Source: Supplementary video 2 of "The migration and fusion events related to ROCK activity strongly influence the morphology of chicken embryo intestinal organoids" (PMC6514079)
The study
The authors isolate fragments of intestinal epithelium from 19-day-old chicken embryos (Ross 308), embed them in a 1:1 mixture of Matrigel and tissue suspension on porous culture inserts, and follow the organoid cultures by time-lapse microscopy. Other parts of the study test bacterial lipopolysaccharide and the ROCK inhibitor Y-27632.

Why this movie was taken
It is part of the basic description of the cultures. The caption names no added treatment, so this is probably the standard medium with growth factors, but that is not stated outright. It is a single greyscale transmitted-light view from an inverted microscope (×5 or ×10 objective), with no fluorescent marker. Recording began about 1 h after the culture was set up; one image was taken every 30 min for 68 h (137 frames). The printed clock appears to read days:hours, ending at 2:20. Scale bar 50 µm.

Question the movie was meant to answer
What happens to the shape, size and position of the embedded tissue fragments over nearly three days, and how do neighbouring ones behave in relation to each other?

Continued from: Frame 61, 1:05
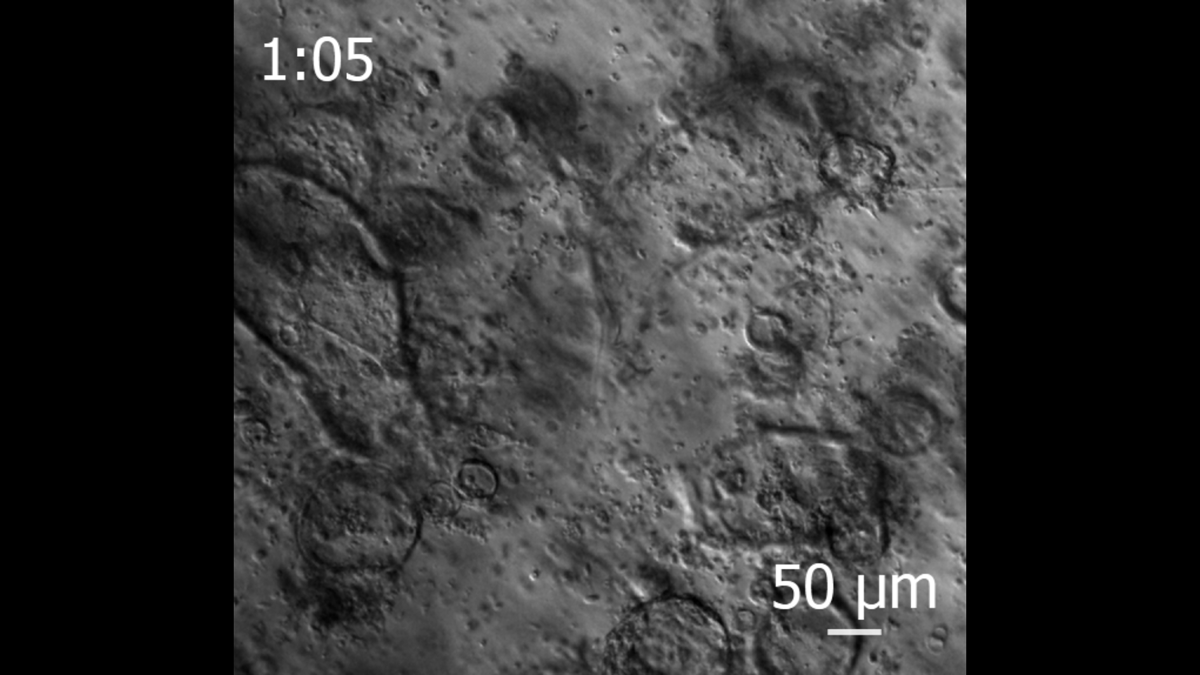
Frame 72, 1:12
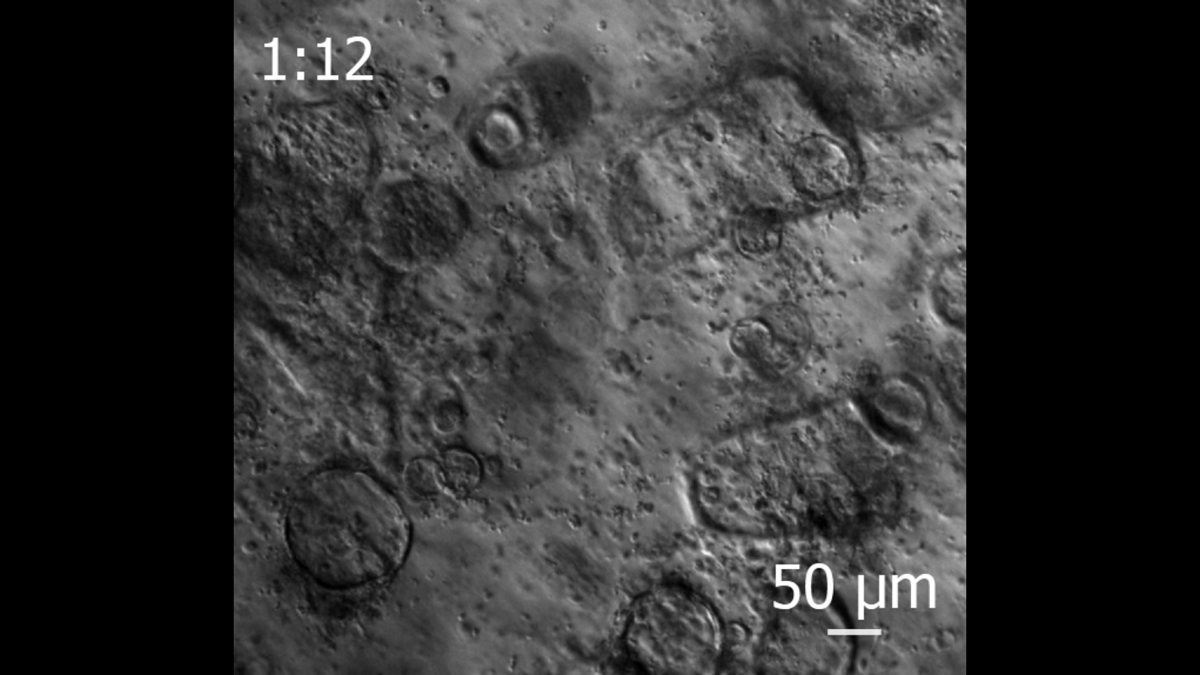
The largest organoid has abruptly lost its lumen, while smaller ones keep organising. The ovoid kept its long arched wall until 1:11, then lost it within half an hour: the space filled with crumpled, grainy tissue beside a dense rounded neighbour about 90 µm wide, while stretches of its side walls stayed in place. The thin-walled vesicle below stays sharp at about 115 µm, so a general focus shift is unlikely. Local wall rupture followed by contraction fits best, although the breach itself is not visible.

The upper-right network went the other way: from about 1:09 its wall bulged into a continuous arch, and the corner vesicle, smoother and rounder, now appears inside it. The epithelium may have engulfed the vesicle, or they may overlap in depth. The loss I called plausible rupture was therefore either repaired or partly defocus.

A dense body and its adjacent vesicle have also gained a shared smooth outline, suggesting incorporation. The lower-right tissue has regained a smooth end, with a taut wall running to a neighbouring vesicle, so its raggedness at 1:05 was temporary.

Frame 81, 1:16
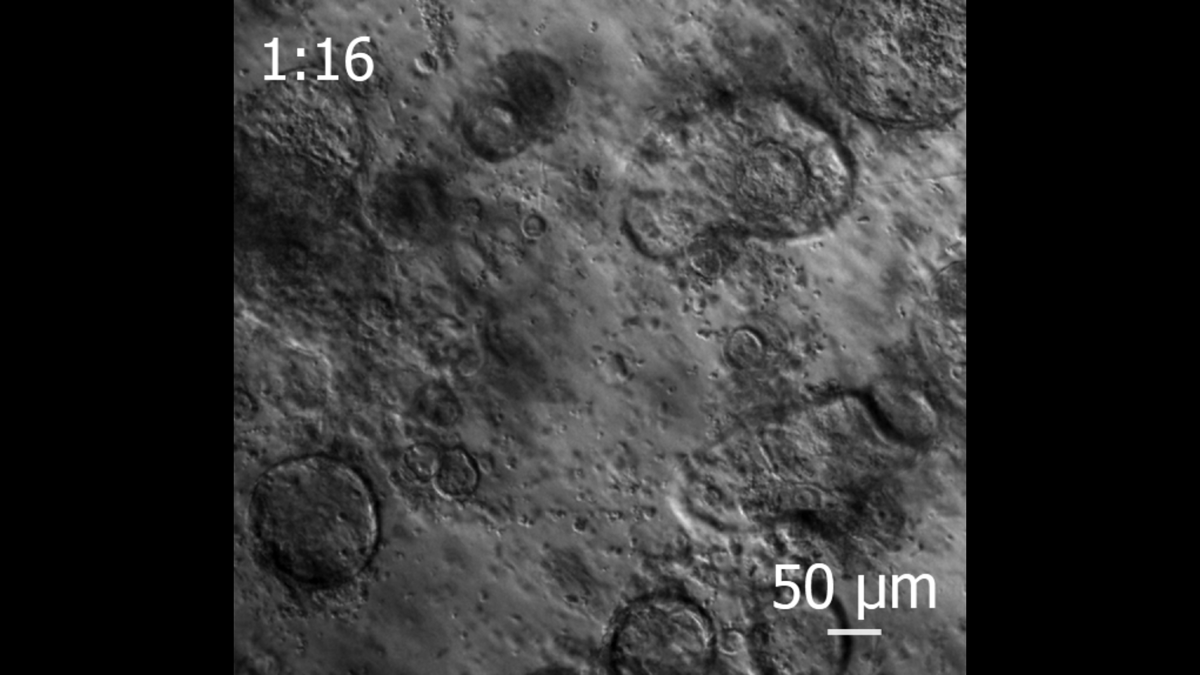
The upper-right network is rounding into one bean-shaped organoid. Its straight, angled walls curved progressively, and by 1:16 its far end had become a smooth lobe with a notch beside it, as expected when lumen pressure and wall tension even out after septa are lost. Overall length stayed near 215–220 µm, so this is mainly remodelling. The enclosed vesicle moved about 45 µm away from the corner and now has its own rim and a clear gap from the wall. This fits a cyst lying in the lumen, though overlap in depth remains possible.

The thin-walled vesicle below the collapsed ovoid gained a small compartment at its lower edge around 1:13. The septum faded by 1:16, leaving one nearly round outline of about 120 µm, probably a small fusion. Two vesicles beside it still touch without merging, so contact alone is insufficient.

The collapsed ovoid has not reinflated. A large smooth-walled organoid now lies close to the bean-shaped one, but their borders remain distinct.

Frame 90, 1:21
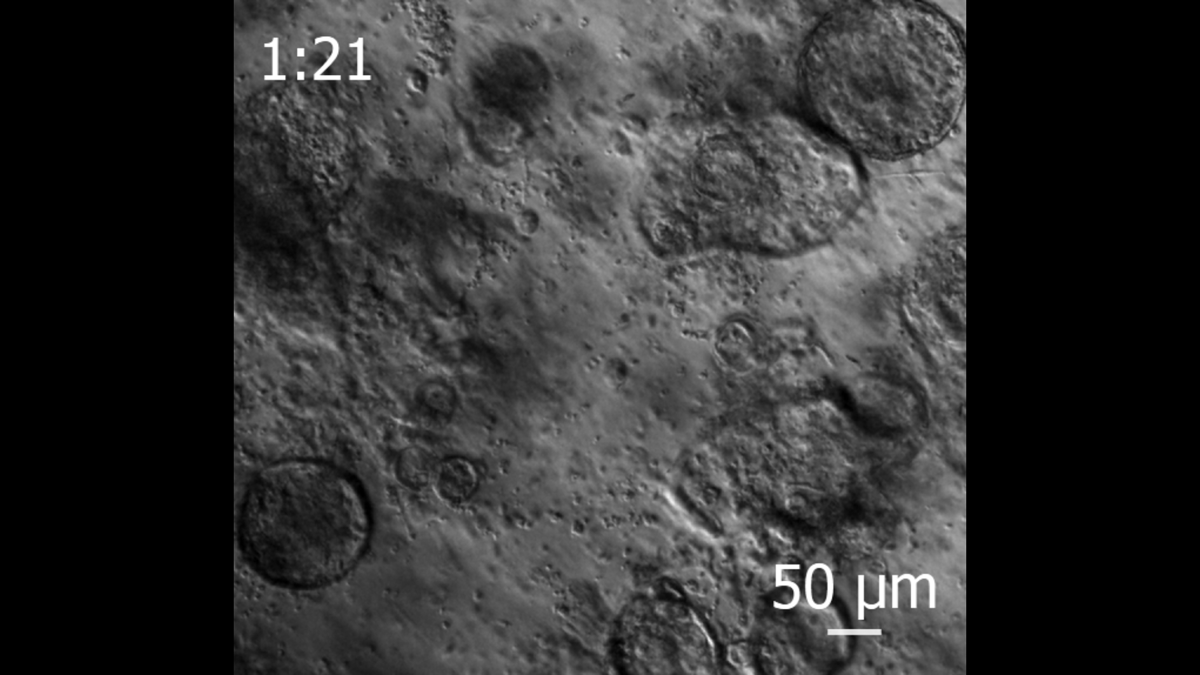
The bean-shaped organoid is finishing its rounding while a larger neighbour presses against it. Its notch has opened out and the end lobe has shrunk into a short taper, giving a smooth ovoid still about 210 µm long, so its wall is probably redistributing under tension and lumen pressure rather than growing. The small cluster at the notch slid along the margin and by 1:21 lies within the outline. That looks like uptake into the wall, although overlap in depth is possible.

The round organoid above, about 155 µm wide, advanced by some 40 µm until the two walls met, several times further than the surrounding gel shifted. Both borders remain, so this is contact, not fusion. The enclosed cyst moved another 40 µm or so away from the contact side, consistent with free movement within the lumen.

The dense body and its vesicle have lost much of their shared outline as the body rounded up, weakening my reading of incorporation. The thin-walled vesicle held at about 120 µm, suggesting that secretion and leakage are balanced.

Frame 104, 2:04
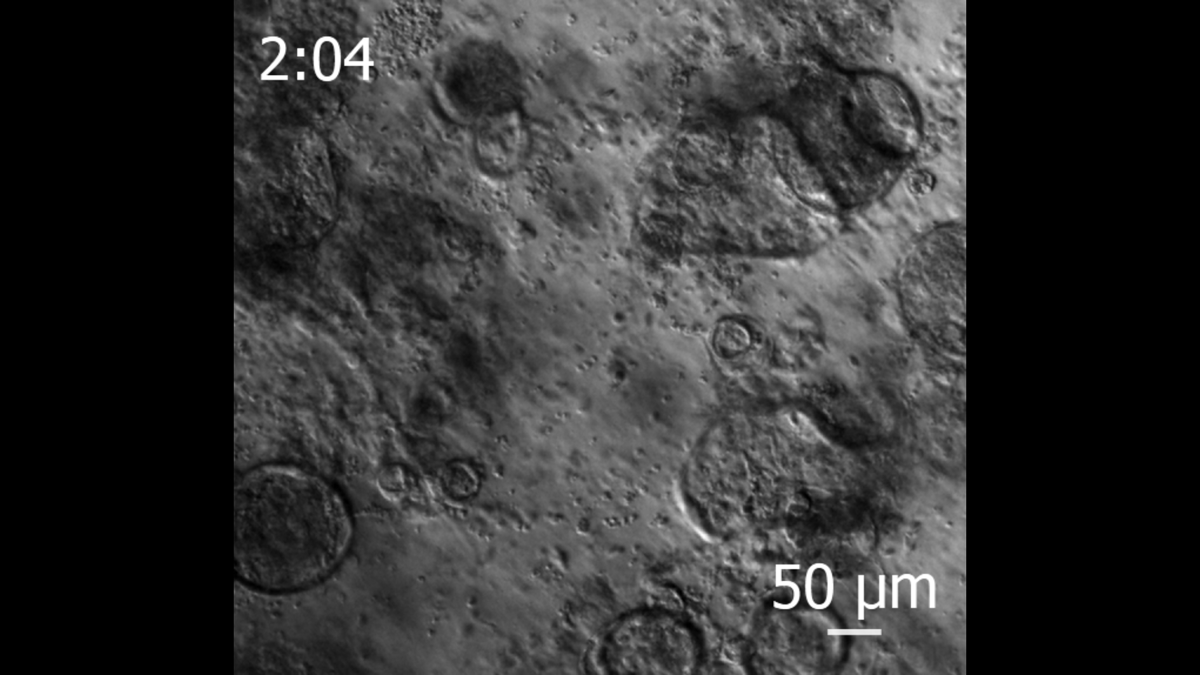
Contact is turning into overlap rather than fusion at the upper right. The round organoid kept advancing, and by 2:00 its rim lay inside the bean-shaped organoid's outline, with both walls traceable through a lens-shaped zone that remains at 2:04. They therefore probably sit partly at different depths, so the contact I described at 1:21 may have been only edges crossing in projection.

From about 1:23 another cyst came in against the round organoid's far side. The pair now has a nearly continuous outer contour with a curved partition inside, which fits early joining with the septum still intact. The round organoid has also darkened and is no longer spherical, probably because it is deformed by its neighbours or losing fluid.

The ragged lower-right tissue has rounded into a smooth dome, suggesting resealing and inflation. A smooth wall also appeared at the collapsed ovoid by 1:22, either tissue reorganising or a neighbour entering focus. The thin-walled vesicle shifted about 20 µm at constant diameter, and the two small vesicles beside it drew apart.

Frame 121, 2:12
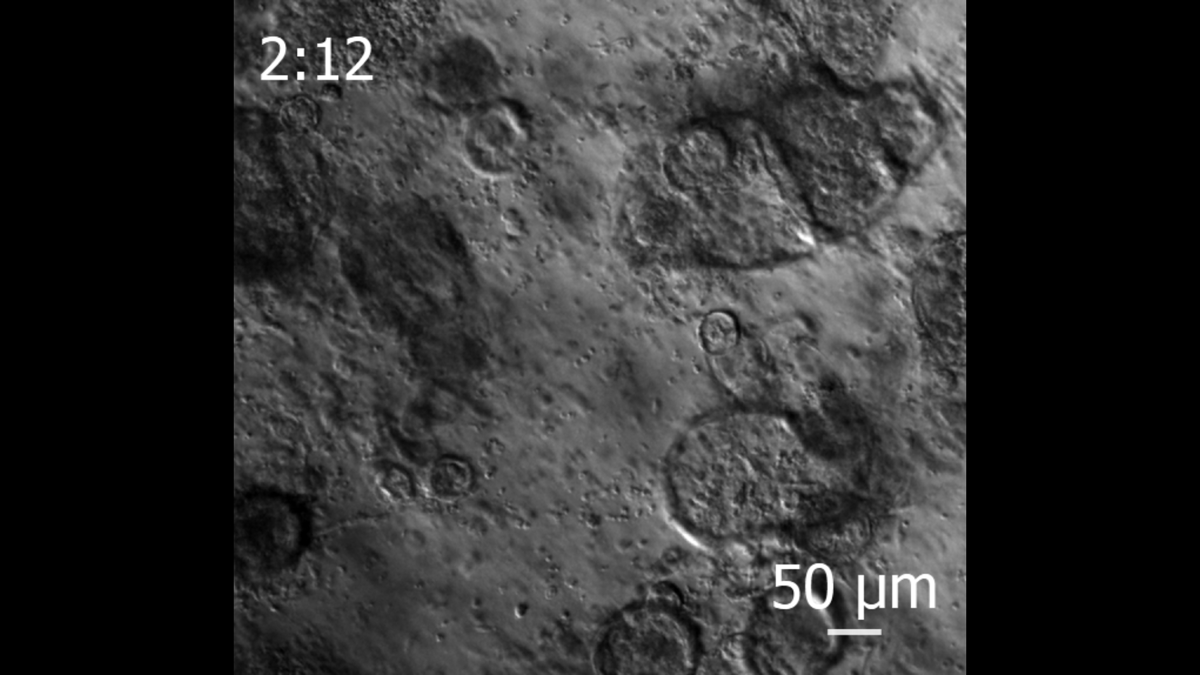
The epithelia at the upper right are changing from overlap to a flattened shared boundary. The lens-shaped zone between the bean-shaped and round organoids narrowed by about 2:08 to a nearly straight, double-lined border, so each probably still keeps its own wall. On the round organoid's far side, a small vesicle reached the septum's edge at 2:05 and was no longer separate by 2:07, probably incorporated. That septum stayed sharp through 2:11 and has now faded; early septum loss is plausible, but the neighbouring cyst blurs too.

The thin-walled vesicle lost its long stability: it held about 120 µm until 2:08, dropped to about 100 µm within the next half hour, then shrank more slowly to about 80 µm. Its wall looks thicker and darker, as expected if it leaked and the epithelium contracted around less fluid. The thin strand that already ran from its edge toward the two small vesicles has lengthened as the wall retreated, so it is probably a stretched attachment.

The lower-right dome has become a nearly closed ovoid about 190 µm long, supporting resealing, though dense tissue still indents it.

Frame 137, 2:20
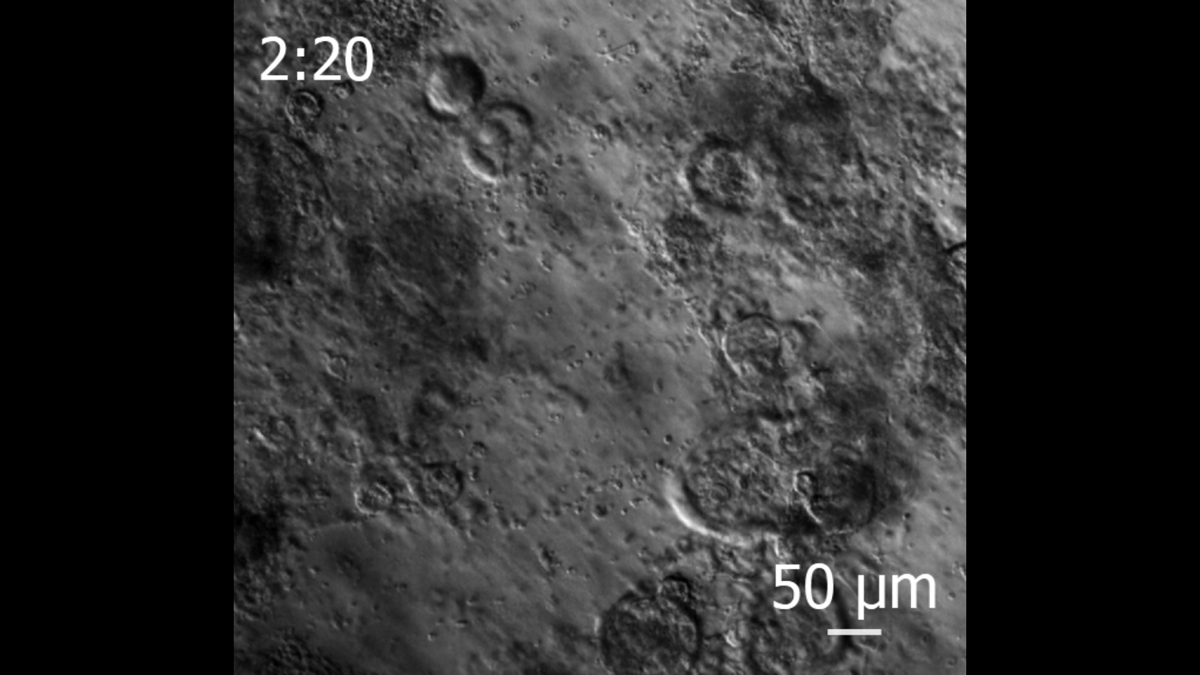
The large organoids at the upper right are collapsing, one after the other. At 2:14 the bean-shaped organoid's wall faded and its flat border with the round organoid bulged toward it again, as expected if the bean lost pressure first; this also supports separate walls. In the same half hour grainy material appeared in the previously clear gel just below and then spread toward the lower-right ovoid, so the bean probably burst and spilled cells and debris. The round organoid and its far-side cyst briefly shared one outline with only a remnant of the septum, so they probably fused. That merged body then lost its lower wall by 2:16 and its arch by 2:20, leaving grainy, contracted tissue. The breach itself is not visible. The enclosed cyst survives at about 65 µm, confirming that it had its own wall; its sharp rim argues against general defocus.

The lower-right ovoid has flattened and its upper wall has crumpled, probably through leakage. The shrinking thin-walled vesicle has dwindled to a dark blur at the field's edge. Small cysts persist, but that need not mean that size makes walls fragile: in mouse pancreas organoids, small ones deflate more often than large ones (PMC7903752). The culture thus ends cycling between fusion, inflation and collapse.

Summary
Torn embryonic intestinal epithelium behaves here as a self-sealing, fluid-filled sheet: junctions and cortical tension probably close it, ion-driven secretion probably inflates it, and leakage or rupture empties it. None of these molecules is labelled. Ragged fragments rounded within the first hours, and the largest became a cyst by 03, which deflated from about 110 to 75 µm by 07, re-expanded by 10 and was pulled apart by 14. The bowl-shaped fragment loosened by 07, was joined by a fragment rising from deeper in the gel by about 09, became multichambered by 18, and formed one ovoid lumen of about 130 by 220 µm by 1:01. It collapsed within half an hour at 1:11. A foam-like network at the upper right lost its septa and rounded into a bean-shaped organoid between 1:01 and 1:21. A round neighbour pressed against it without fusing, and both collapsed between 2:14 and 2:20. Growth thus came largely from joining and inflation; division was not resolved.

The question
The movie answers partly. Shape changes are clear: angular, dense fragments (0000) became rounded bodies and cysts (07), then smooth, thin-walled organoids (1:01, 1:16). Size did not rise steadily; lumens enlarged by inflation and joining, then several collapsed (2:20). Fragments moved tens to hundreds of micrometres in different directions, so gel drift alone cannot explain it. Neighbours met with several outcomes: compaction into one body (by 05), shared walls followed by septum loss (1:01 to 1:16), lasting contact, or separation. Fusion is well supported where septa vanished inside a continuous wall, but a single focal plane leaves other contacts uncertain. No breach is resolved in the late collapses, although grainy material spread into clear gel as the bean collapsed (2:14), which supports rupture there. A wider field in the same study follows a similar course, with large cysts near 1:03 and much granular tissue by 1:21.

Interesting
First, lumens joined in steps: neighbours shared a wall, then the septum disappeared (1:01 to 1:16). In MDCK and pancreatic spheres, lumen pressure drives fusion by breaking the junctions between lumens (PMC12238380); septal cells here may also retract or die. In the study's comparison movie, a cluster given lipopolysaccharide plus ROCK inhibitor still kept its partitions at 1:20, whereas with lipopolysaccharide alone chambers merged, which hints at a role for contractility, from one field each. I am fairly confident of the sequence, not the mechanism; 3D imaging of membrane, ZO-1 and active caspase-3 would distinguish these.

Second, cysts deflated within about an hour (by 07; at 2:08), and the first one refilled. Similar 30 min to 2 h deflations in mouse pancreas organoids are explained by pressure-driven rupture and resealing (PMC7903752). I am fairly confident of deflation, less so of rupture except at 2:14. Luminal dextran would reveal leakage; forskolin, or blocking CFTR or NKCC1, would test secretion, and myosin inhibition would test contraction.

Third, a cluster travelled about 250 µm or more by 14, leaving a long path, part of which shortened near 17 and remained as a pocket that joined the network by 1:01. An epithelial sleeve is favoured over a gel channel, because in the wider field a similar tube is drawn out of an epithelial fragment and later shortens. Labelled laminin, beads and membrane dye would show whether cells line it and whether traction deforms the matrix.

